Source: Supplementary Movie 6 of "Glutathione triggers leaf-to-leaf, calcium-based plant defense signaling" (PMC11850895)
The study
The authors ask which chemicals released at a wound act as signals between leaves of Arabidopsis thaliana. They wound one leaf, or apply a test compound to its cut edge, and follow cytosolic calcium and defence responses in other, untouched leaves.

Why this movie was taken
It is a close view of one distant leaf, leaf 6 (label L6), in a GCaMP3 plant without added mutations. Glutathione (label GSH), 100 mM, was added to the wound of leaf 1; leaf 6 was not itself treated. Companion movies show leaf 6 after glutamate or after mechanical wounding. GCaMP3 is a green calcium sensor, brighter when cytosolic calcium rises; the display runs from dark through green to yellow, with yellow apparently the brightest, though no colour key is visible. Single panel, epifluorescence stereomicroscope, one image every 2 s; the printed clock runs from 000 to 600 sec. Figures in the paper take application as 0 s; that the movie clock does the same is likely but not stated. No scale bar is visible.

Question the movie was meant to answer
Does calcium change in leaf 6 after GSH is applied to leaf 1 and, if so, when, where, and with what spatial pattern over time?

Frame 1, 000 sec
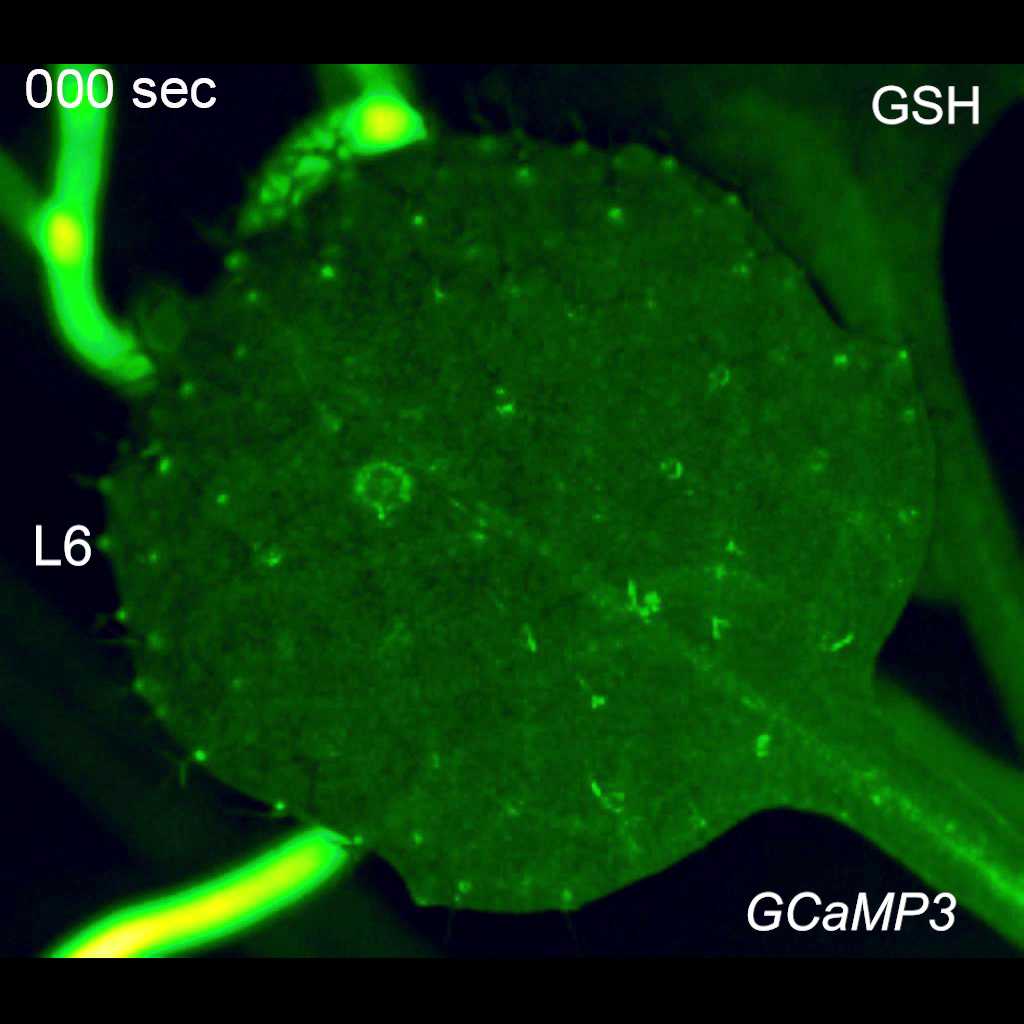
Leaf 6 appears to be at rest, with low cytosolic calcium across the blade apart from one small patch. GCaMP3, a calmodulin-based GFP sensor, is uniformly dim over the lamina, and no front or brightened vein network is visible. The midrib is only faintly brighter, most clearly where it continues into the petiole, the leaf's vascular link to the rest of the rosette. With one frame, this steady contrast could reflect tissue thickness or sensor amount as easily as calcium.

The small bright points over the blade and margin are probably trichomes and their bases. The larger ring beside the midrib is about 6 to 7% of the blade's width, too broad for a single trichome base, so it is more likely a patch of many cells, perhaps already active after handling. The intensely bright, rod-like structures beside the blade are probably roots, which look the same in the companion whole-rosette movie; they are not a response.

In other work, plant cells keep cytosolic calcium near 100 nM, and glutamate released at wounds opens glutamate receptor-like (GLR) channels, launching calcium waves along the vasculature. Leaves five positions apart, like 1 and 6, usually share systemic signals (n + 5 pattern, PMC12411437). The experiment asks whether glutathione, a glutamate-containing tripeptide, can also trigger a signal that reaches an untouched leaf. If calcium rises as a front arriving through the petiole, petiole and midrib should lead; other orders would point to delivery or sensitivity elsewhere in the vein network.

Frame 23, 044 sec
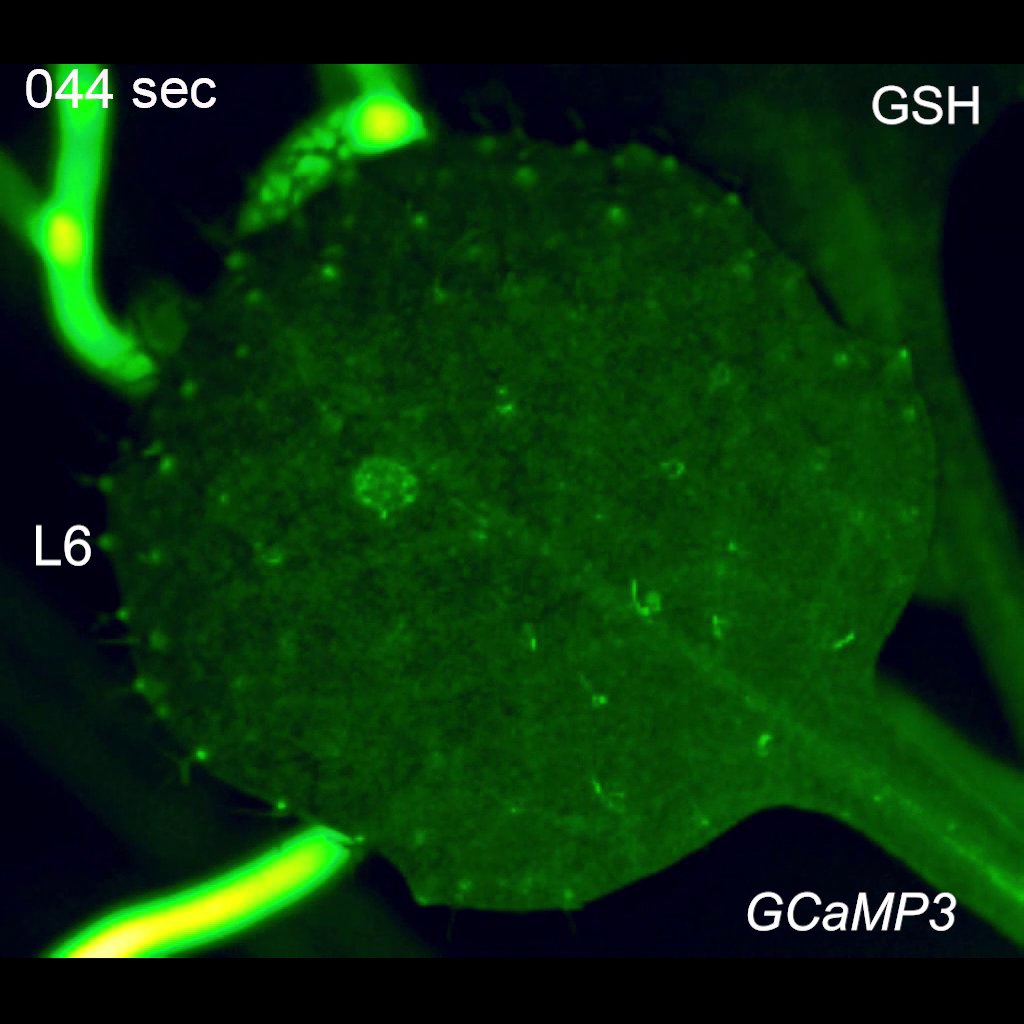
Leaf 6 shows no sign of a systemic calcium signal by 44 s. GCaMP3 stays low in the lamina, midrib and petiole, and no vein brightens. This is probably a baseline taken before treatment: in the companion whole-rosette movie, leaf 1 is already cut at 000 sec but glutathione is pipetted onto it only at about 50 s, and this recording probably follows the same protocol. If so, the silence says nothing yet against glutathione, and suggests the earlier cut is not driving an ongoing response here.

The blade dims by about a tenth, which may reflect bleaching or resting calcium settling under the excitation light. The one local change is in the ringed patch beside the midrib, whose centre gains signal from about 20 s while nearby points and blade tissue keep fading. Its cells are therefore probably raising their own calcium, filling the ring inward. In other work, touching a trichome sends a calcium wave concentrically outward (PMC8904797); whether handling of a trichome started this patch is a guess. Nothing spreads from it into distant tissue.

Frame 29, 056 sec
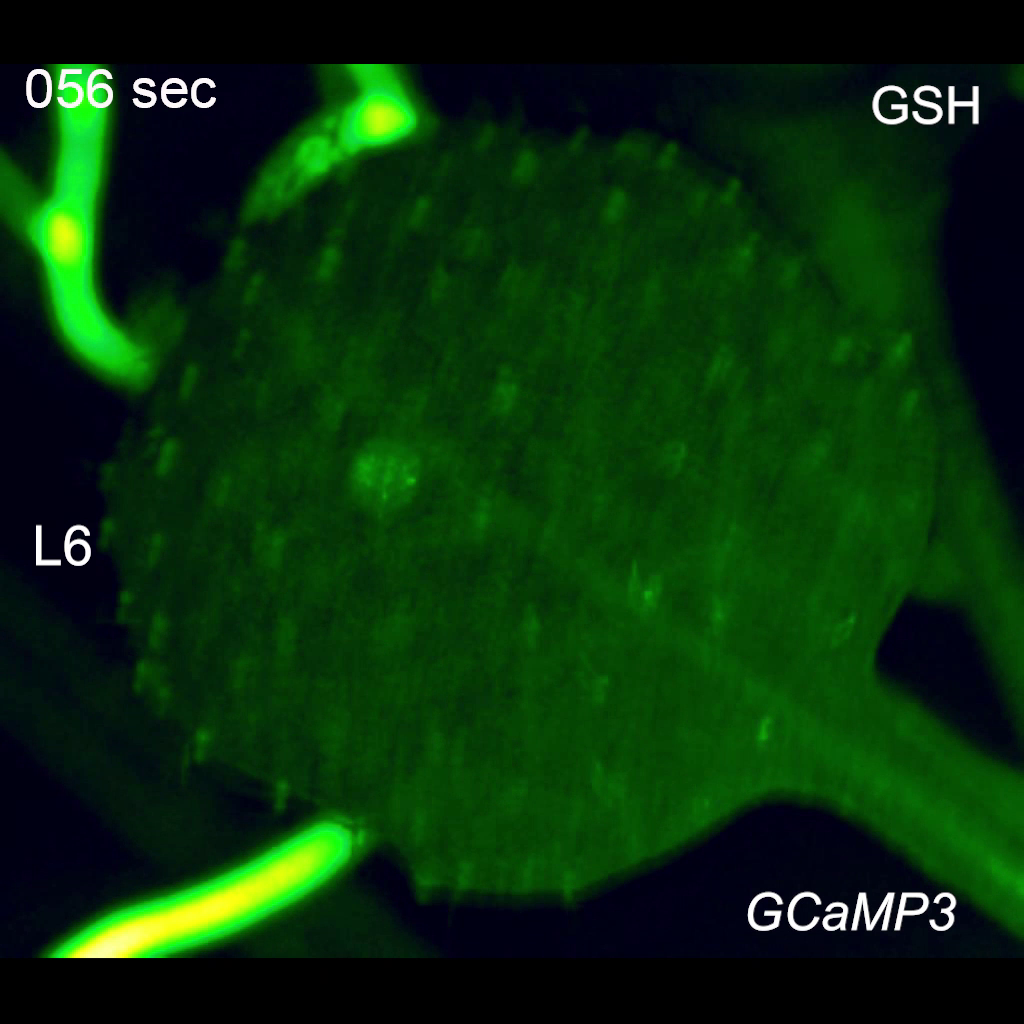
Leaf 6 is being shaken mechanically but still shows no systemic calcium signal. The blade jolts at 48 s, largely resettles by 54 s and is moving again at 56 s, yet GCaMP3 stays low in the petiole, midrib and lamina. The whole leaf smears together, so an outside push is more likely than a movement of its own. In other work, mechanical stimulation of trichomes raises calcium around their bases (PMC8904797), but the jolt gives no such widespread rise here so far.

The intense glow beside the margin, present only at 54 s, is out of focus and leaves no brightened tissue behind, so it is probably the pipette passing above the plant. In the companion whole-rosette movie the pipette reaches leaf 1 at about 48 to 54 s on the same kind of clock. Glutathione is therefore probably reaching leaf 1 now, and any delay should be counted from about 50 s rather than from the clock's zero.

The ringed patch beside the midrib is already brighter at 56 s than before the jolt, although the blur dims the points around it. That favours a real, local calcium rise in its cells over a change of focus.

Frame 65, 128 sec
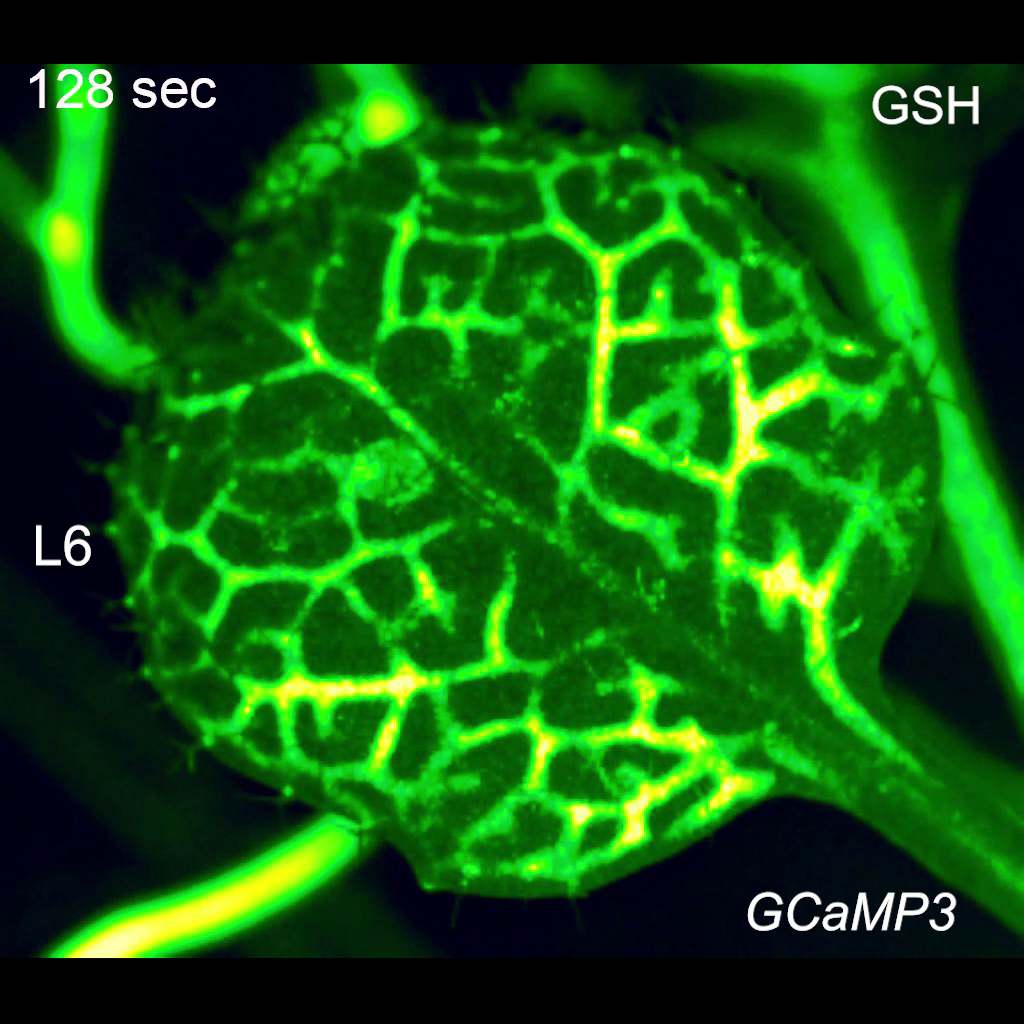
Leaf 6 now mounts a systemic calcium response that starts in outer veins and works toward the midrib. A neighbouring petiole, close to where the tool passed and so perhaps that of leaf 1, brightens along its length from about 60 to 70 s. Leaf 6 follows at about 88 s in a short side vein near the margin, some 35 to 40 s after the likely application. By 104 s GCaMP3 is raised in about 14% of the tissue farthest from the midrib but only 2% beside it, and by 128 s the active segments have widened and joined into a network.

No petiole-to-tip front appears: petiole and basal midrib stay dim, and one basal side vein extends its response back toward the petiole. In the companion glutamate movie the order differs, with veins near the petiole responding first, so lag of the midrib is not simply a property of thick leaf-6 tissue. Xylem flow could carry a ligand through the main veins to finer outer veins, where it is unloaded or sensed first; this is a guess. In other work, GLR3.3 lies in phloem cells and GLR3.6 in xylem contact cells (PMC12411437); channels are not shown here.

The patch beside the midrib keeps brightening before any vein reaches it, so it is a separate, local rise.

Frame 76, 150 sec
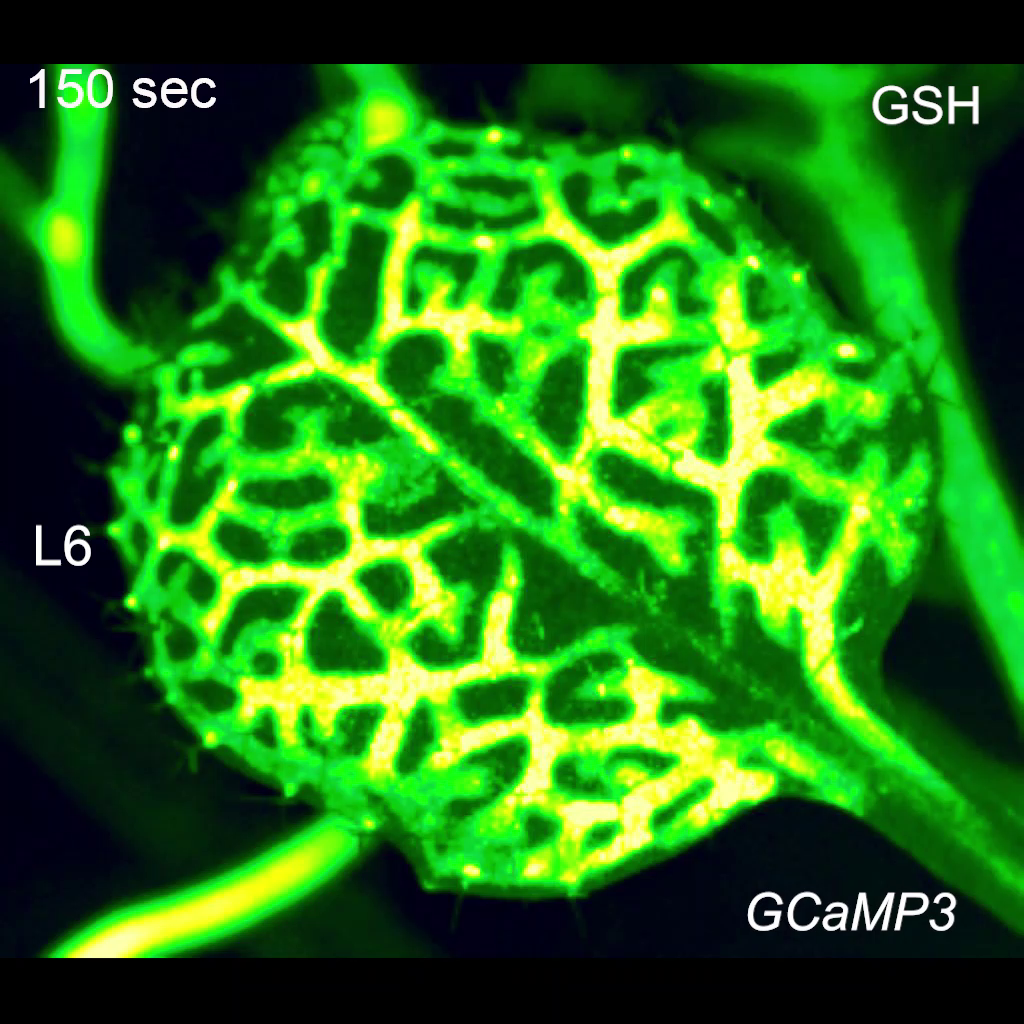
Leaf 6 is spreading its calcium response in two ways: along more of the vein network, and outward from veins already active. GCaMP3 climbs steadily in the side veins, and fine connecting veins and blind-ending veinlets fill in by 150 s. The midrib responds progressively from its tip-side half toward the base, while its basal part still lags. Two lateral strands also strengthen toward or into the petiole, whose centre stays dim.

This tip-to-base order runs against incoming xylem flow, so it probably reflects later activation of thicker or less responsive tissue, or cell-to-cell relay, rather than delivery.

The signal bands broaden into the areoles, the islands of tissue between veins, but many centres remain low. Bundle-sheath and nearby mesophyll cells are probably being recruited as a ligand leaks from the xylem, or as calcium, ROS or electrical signals pass between neighbours. Scattered light from bright veins may exaggerate this width. Small points along the margin also brighten, possibly vein endings at hydathodes or trichome bases.

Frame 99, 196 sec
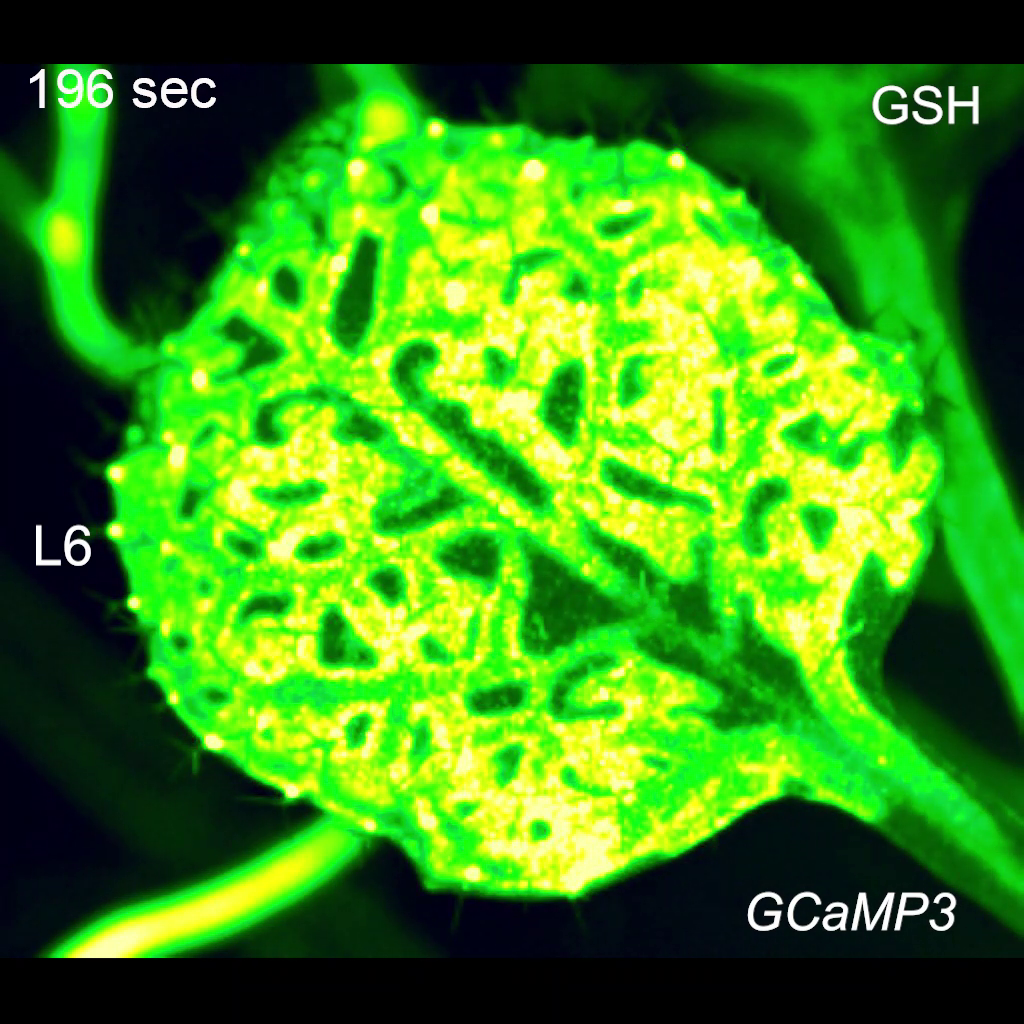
Leaf 6 is passing its calcium response from the veins into the mesophyll while its side veins begin to recover. From 150 to about 172 s, GCaMP3 signal advances inward from the vein borders and veinlet ends, joining across many areoles. Small quiet centres remain at 196 s, with larger ones beside the basal midrib, though their signal is still creeping upward. A ligand leaking from the xylem and thinning as it diffuses or is taken up could set this pace, as proposed for wound signals in other work (PMC9586480), though a cell-to-cell relay would look similar.

The side veins peak at about 150 to 165 s and then dim, fastest in the tip-side half and more slowly toward the base; the tip-side midrib follows after about 172 s. Neighbouring mesophyll stays high. This makes the outward spread real rather than mainly scattered light, as I cautioned earlier. Vein-associated cells are probably pumping calcium back out of the cytosol as their channels close or desensitise.

The petiole strands widen and its centre rises modestly. Bright points now also dot the inner blade, favouring trichome bases for those, with hydathodes still possible at the margin.

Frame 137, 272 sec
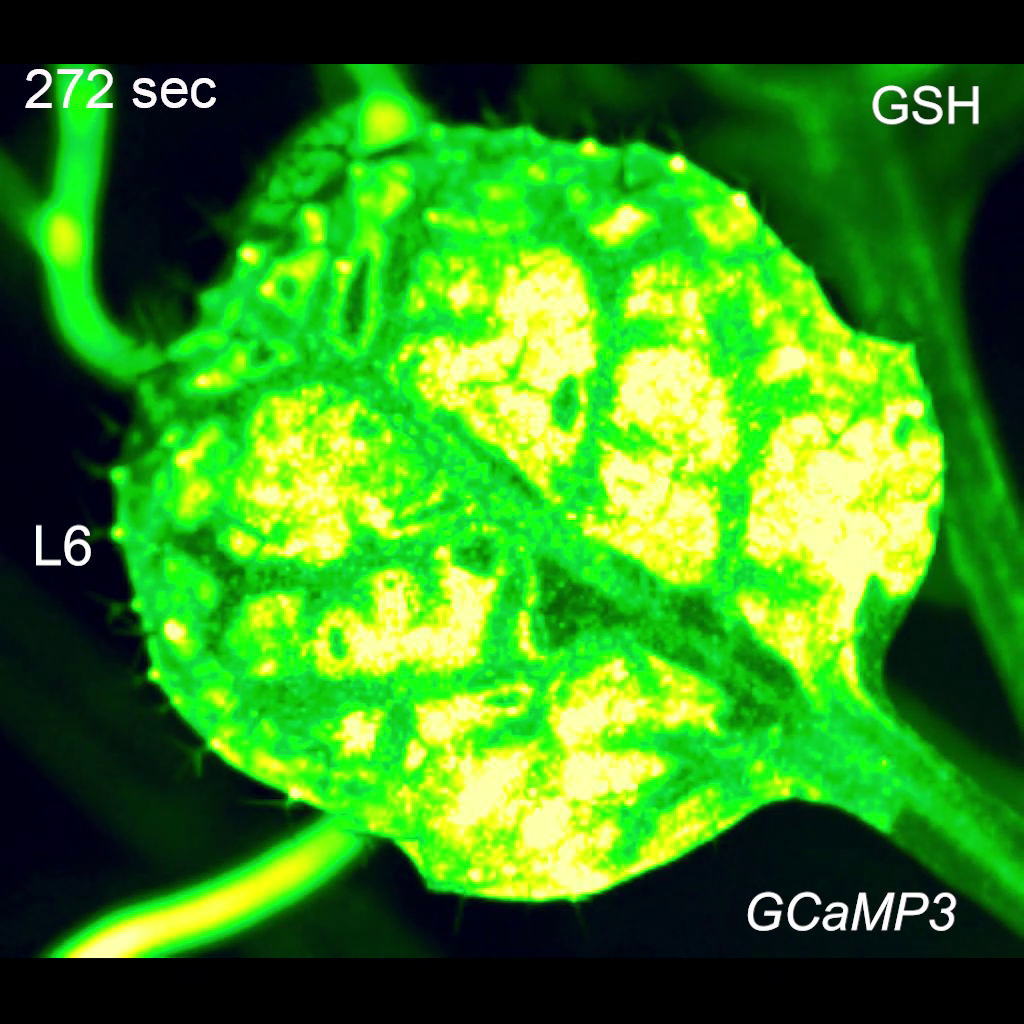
Leaf 6 is reversing its calcium pattern: veins recover while the mesophyll between them stays active. The tip-side veins and midrib keep losing GCaMP3 signal through 234 s, whereas basal side veins pause at an intermediate level before falling again; by 272 s the veins form a dim network around bright islands. Recovery does not simply follow the order of activation, because basal side veins started no later than tip-side ones yet recover more slowly. Removal by pumps and exchangers may be slower, or stimulation longer, toward the base. The veins remain above rest, though glow from the mesophyll may add to this.

Most quiet areole centres now fill from their edges, so they were delayed rather than beyond the signal's reach. Because they fill while nearby veins decline, high vein calcium seems unnecessary for late spread; lingering apoplastic ligand or a mesophyll relay could sustain it. Patches beside the basal midrib still lag.

Tip and margin tissue, many marginal points and the outer petiole strands also decline, while the petiole's centre holds its modest rise. Inner and basal mesophyll remains strongest, perhaps at the display's ceiling.

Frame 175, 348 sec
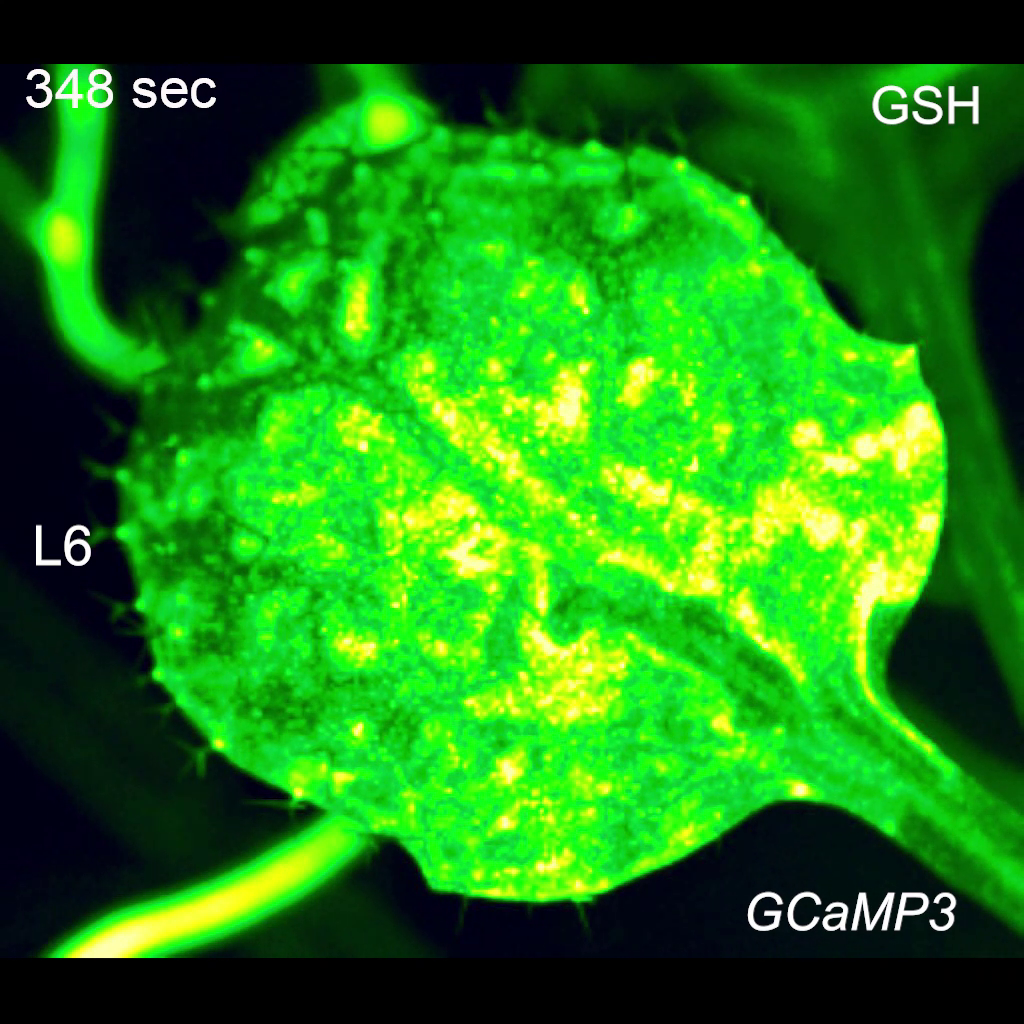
Leaf 6 is now clearing calcium from its mesophyll, while the last-reached cells are only starting their response. GCaMP3 falls first in tip and margin mesophyll, then across the inner blade. By 348 s the bright islands have broken into patches and the dim vein network has largely lost its contrast, with the strongest signal left beside the midrib and toward the base.

An elongated areole near the tip shows the late spread clearly: its bright rim closes inward and fills the quiet centre by about 336 s, after its bordering veins have dimmed. Tissue beside the basal midrib also fills inward, and a narrow strip runs from the basal margin along the petiole edge, so decline in the petiole was not uniform.

Rims fading as centres peak fits a brief calcium pulse in each cell, started later farther from veins. A mesophyll relay or slowly diffusing ligand could both set that delay; pumps and exchangers probably end each pulse.

